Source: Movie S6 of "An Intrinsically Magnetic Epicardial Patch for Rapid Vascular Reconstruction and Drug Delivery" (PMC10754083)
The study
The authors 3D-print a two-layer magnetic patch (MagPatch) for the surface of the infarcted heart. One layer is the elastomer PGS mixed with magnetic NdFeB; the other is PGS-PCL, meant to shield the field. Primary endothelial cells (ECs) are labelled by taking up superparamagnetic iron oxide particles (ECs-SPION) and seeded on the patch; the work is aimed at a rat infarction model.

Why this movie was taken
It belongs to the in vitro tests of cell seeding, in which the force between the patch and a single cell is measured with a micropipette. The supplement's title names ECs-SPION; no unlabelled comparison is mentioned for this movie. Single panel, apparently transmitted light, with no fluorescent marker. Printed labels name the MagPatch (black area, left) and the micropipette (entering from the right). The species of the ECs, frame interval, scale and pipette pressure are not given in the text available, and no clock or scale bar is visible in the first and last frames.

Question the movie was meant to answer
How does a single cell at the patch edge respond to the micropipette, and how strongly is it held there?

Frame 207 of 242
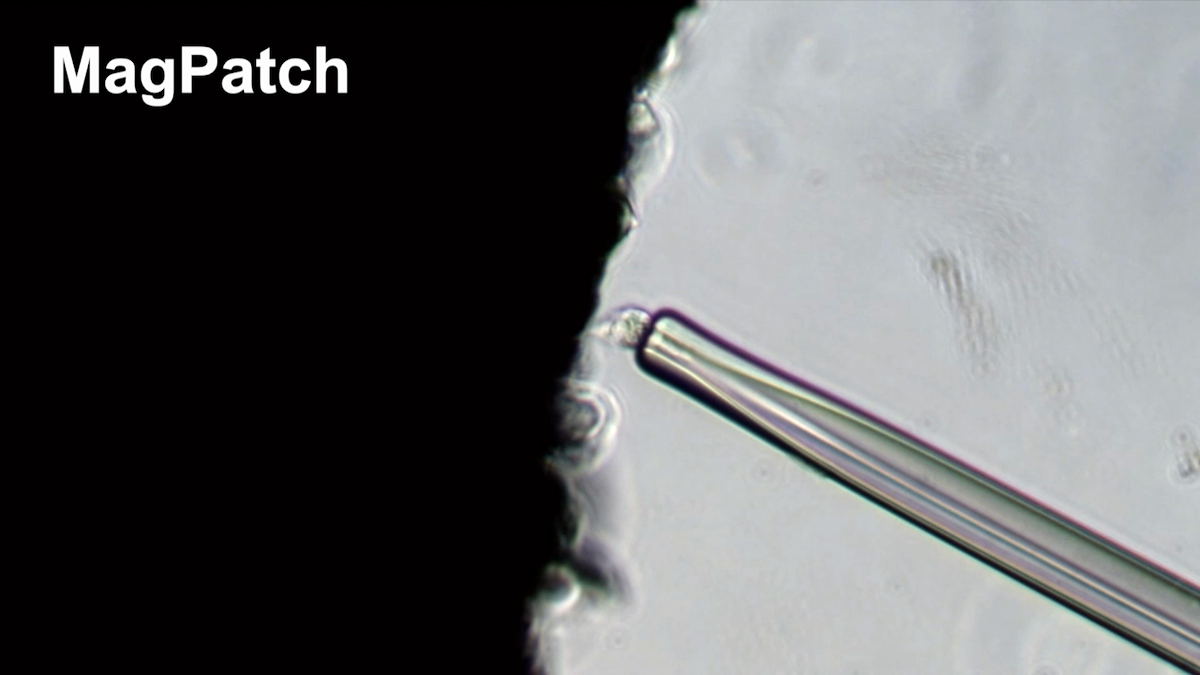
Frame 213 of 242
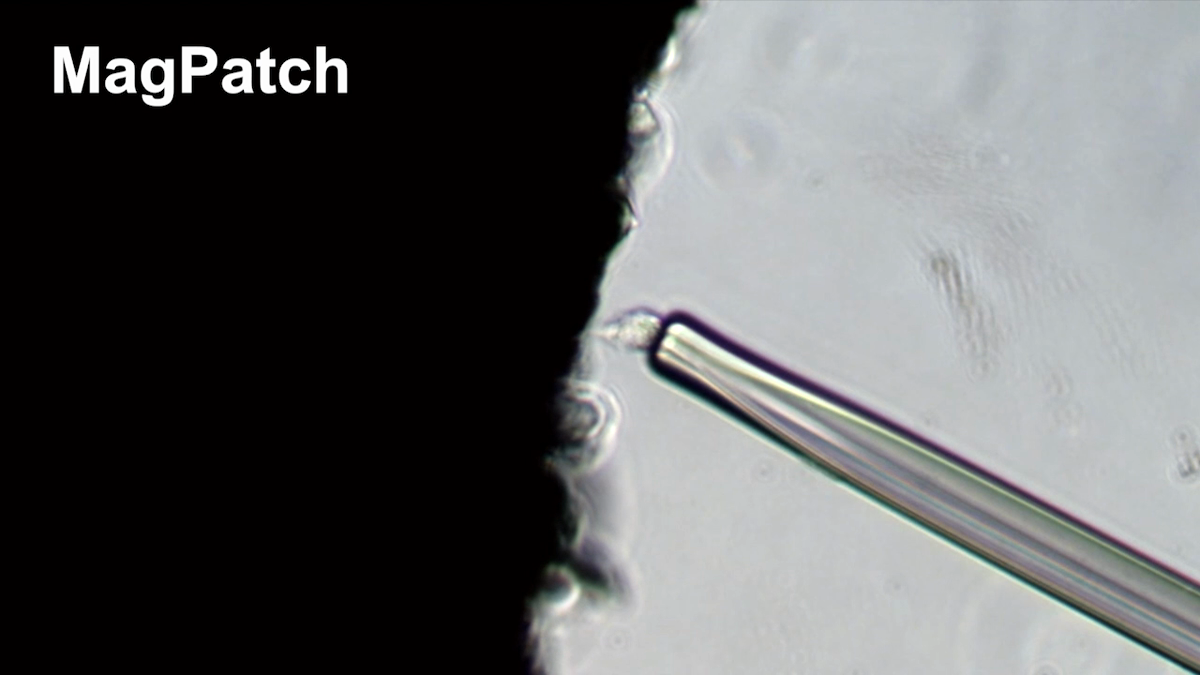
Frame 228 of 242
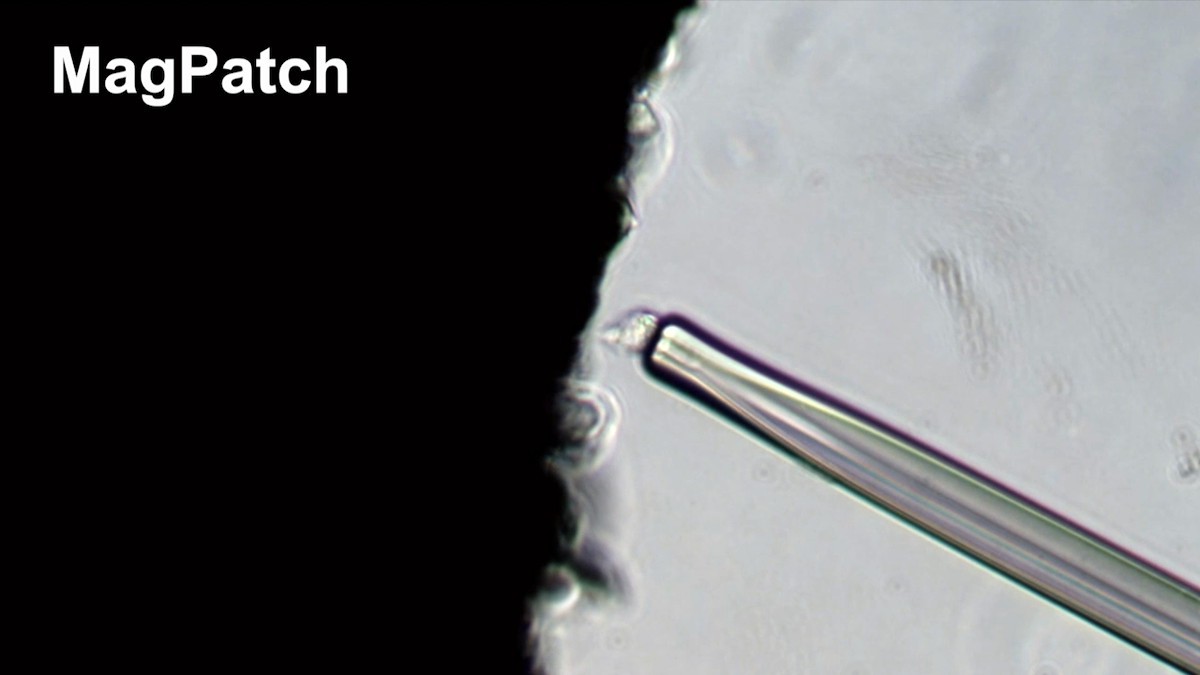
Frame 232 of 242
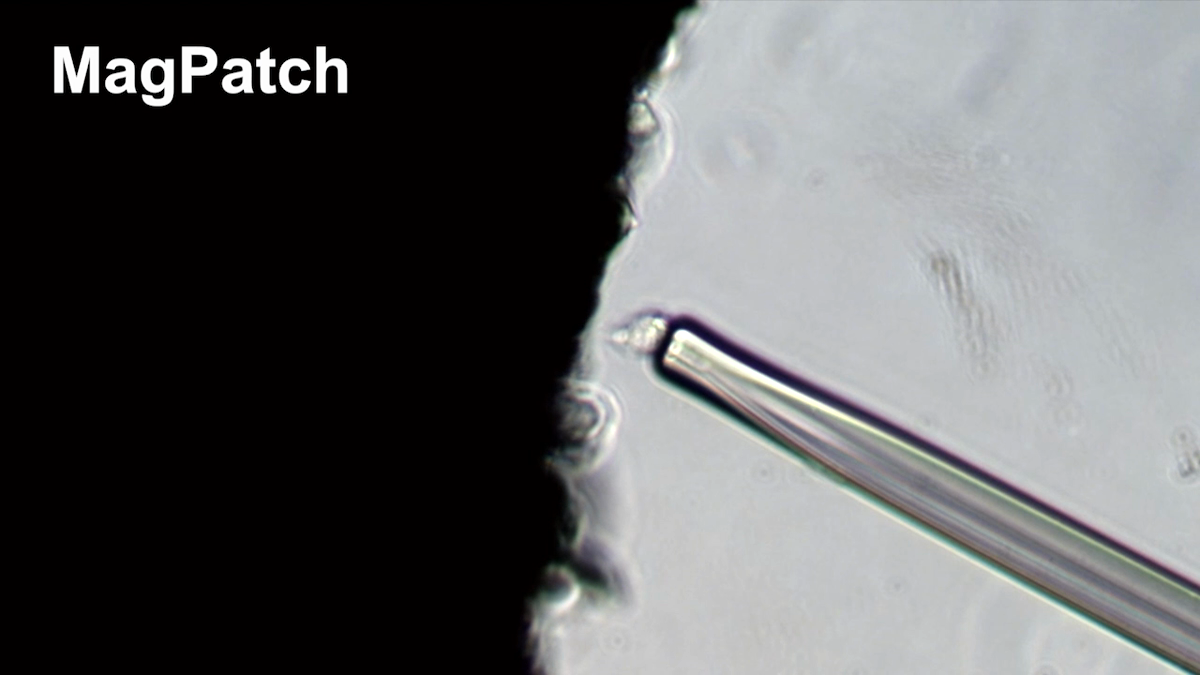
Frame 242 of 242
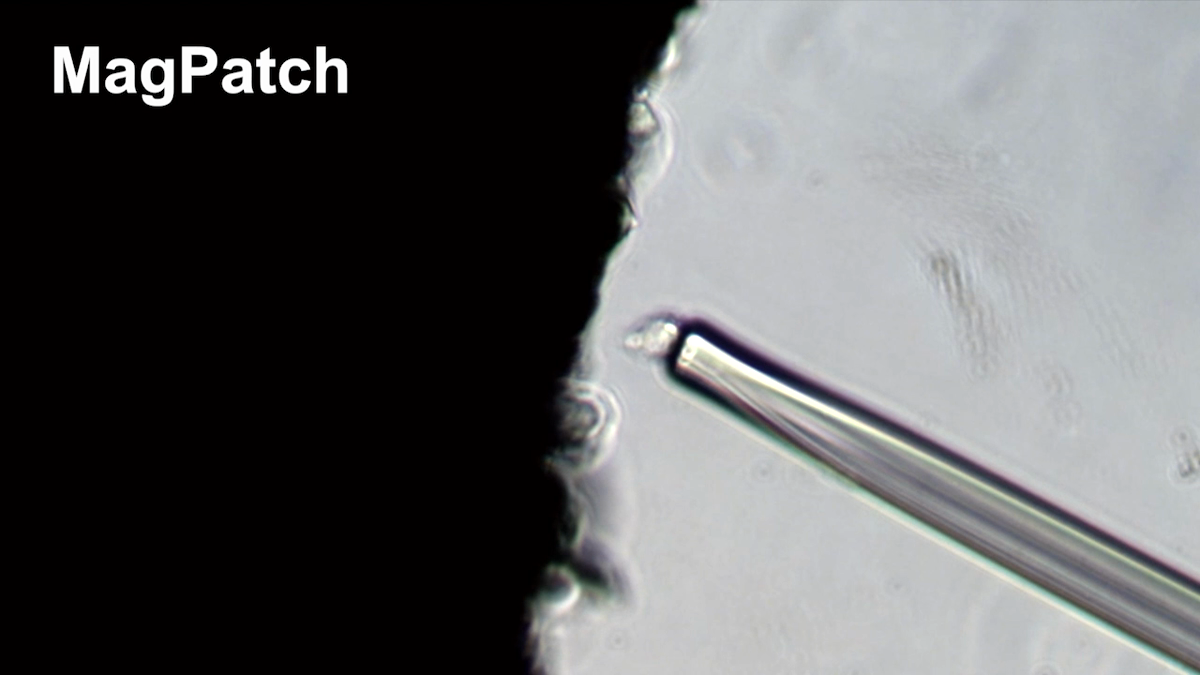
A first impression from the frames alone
Stretch is localized in a pale zone on the patch side, and this zone may not be ordinary cytoplasm. Seen: at 202 the cell is a nearly round granular body. By 207 to 219 a pale, smooth taper lies between it and the patch, while the granular body lengthens only modestly. The granules stay on the pipette side, away from the magnet. Established: a cortex stretched uniformly should carry granules along with it, whereas membrane separated from cortex (a bleb or tether) often excludes organelles. Endocytosed iron would be pulled toward the magnet. Inference, three readings: (a) membrane has peeled from the cortex near a local adhesion; (b) the granules are not the iron vesicles, or are trapped in the cytoskeleton so that the field cannot move them; (c) the taper is a second body, such as matrix, polymer film or a neighbouring cell remnant, first hidden by the edge and drawn out with the cell. Under (c) the failure would not be at the cell-patch bond that the test is meant to measure.

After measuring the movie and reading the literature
Pale tail on a pulled cell
In one film of one iron-loaded cell being pulled off a magnetic patch, a pale tail is drawn out between cell and patch and leaves with the cell, but whether it truly lacks granules and what it is made of cannot be told, because the cell also drifts out of focus.

This rests on one cell in one film. The tests that would settle what the tail is (membrane, actin and matrix stains, a focus stack) and whether magnetism matters (an unlabelled cell, a demagnetised patch) cannot be run here.

A rounded, granular endothelial cell on the edge of a magnetic patch is drawn away by a glass pipette. The first reader saw the stretch concentrated in a pale, granule-free zone facing the patch. The taper is real in this pull; that it lacks granules is not established.

Pale material already lies on the patch side in the first live frames and is plainly drawn out by frames 188-200, earlier than claimed. It narrows to one point and lengthens, by eye, from about 12-14 to 30-35 pixels while the body keeps its size. An automated outline failed to confirm these lengths and gave a shorter taper. The patch does not drift and a neighbouring cell stays sharp.

Is the taper empty of granules? Its texture is lower than the body's from 192 to 223, but far above empty field: 14.6 against 18.1 and 2.4 at frame 204. By 236 taper and body are alike, and in between the patch-side half of the body itself is smooth. The pipette and held cell drift out of focus, and over the clip this tracks the body's pallor. But frame-to-frame changes do not correlate, and the body stays pale when the pipette partly refocuses. Focus, tilt and real content cannot be separated. The position of iron cannot be read from the unidentified granules; particles inside cells move toward a magnet only slowly in published work.

In frames 214-223 the pipette wanders about nine pixels while the cell barely follows. The cell drifts back some six pixels toward the patch, but the tail stays extended. From 223 to 229 the tip lets go in at least two steps, possibly across cuts, and a rounded knob leaves with the cell. I favour cell material drawn out at a local adhesion (60%) over a second body (18%), a bleb (17%) or pure optics (5%). The dark seam between knob and body counts against me, and the site on the patch was hidden before the pull.

The paper reports detachment and 192 nN per cell, from labelled minus unlabelled force. Figure 2d shows another pull with no taper marked; the tail is not mentioned in the passages read. The nearest opened work finds adhesions still acting after the measured force has fallen to zero; tethers, stepwise release and peeling are known. What is left is one further example and a modest, untested caution about reading peak force as magnetic force.

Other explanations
(1) Bleb or membrane peeled off the cortex: 17%. For: smooth, bright, rounded knob after release; taper less textured than body at 192-223. Against: texture well above empty field, pale material preceded the pull. No membrane or actin marker, so untested.
(2) A second body (matrix, polymer film, remnant of another cell) pulled out with the cell: 18%. For: dark seam between knob and body in 204-242; pale wedge at the edge from the start. Against: no visible loss from the patch rim, but the cell hides the site beforehand, so this is weak evidence.
(3) Purely optical, no real taper: 5%. Against: it moves with the cell and lets go in steps while the patch stays sharp. For the pallor alone, focus or tilt remains a plausible but unproven contributor.
(4) Inference that iron vesicles should lie on the magnet side, so the granules are not iron or are trapped: not testable; the granules are unidentified. In cells carrying carbide particles, agglomerates shifted toward a magnet (fields up to 0.15 T) only slowly, so lack of polarity in a short clip is weak evidence either way.

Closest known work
Nearest: PMC10103301 (opened at passages): adhesion components still act on the substrate after the measured pulling force has returned to zero. Same: final release is not the force peak. Differs: HeLa cells, FluidFM, no magnet, no tail image in the passages read.
PMC6007310 (opened at passages): same class of micropipette assay and theta <10 degrees; uses round cells; no drawn-out tail in the passages read.
PMC8230032 (opened at passages): membrane tethers, ~200 nm thin and up to ~20 um long, including from endothelial cells; thinner than this taper appears.
PMC3589411 (opened at passages): stepwise separation explained by compliant cells, tethers or filopodia.
PMC5125162 (opened at passages): AFM shear detachment of chondrocytes by peeling.
PMC5006615 (opened at passages): slow movement of magnetic particles inside cells.
PMC8964576 (opened at passages): micropipette review.
Left as new: only one image sequence of such a tail on an iron-loaded endothelial cell on a magnetic patch.

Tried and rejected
First crop missed the cell; repeated. Automated outlines failed through halos and pipette and gave a shorter taper than the eye. The frame-to-frame focus test was not significant and the partial refocus at 224-227 did not restore dark granules, so "focus explains the pallor" was reduced to a possible contributor. An earlier-frame correlation (rho 0.50, frames 83-177) was set aside because the pipette overlaps the box. "No recoil" was withdrawn: the cell drifts back about 6 px. Residue on the patch cannot be tested. Rejected: microscope refocus; onset at 202-207. Searches gave related force studies, not this image.

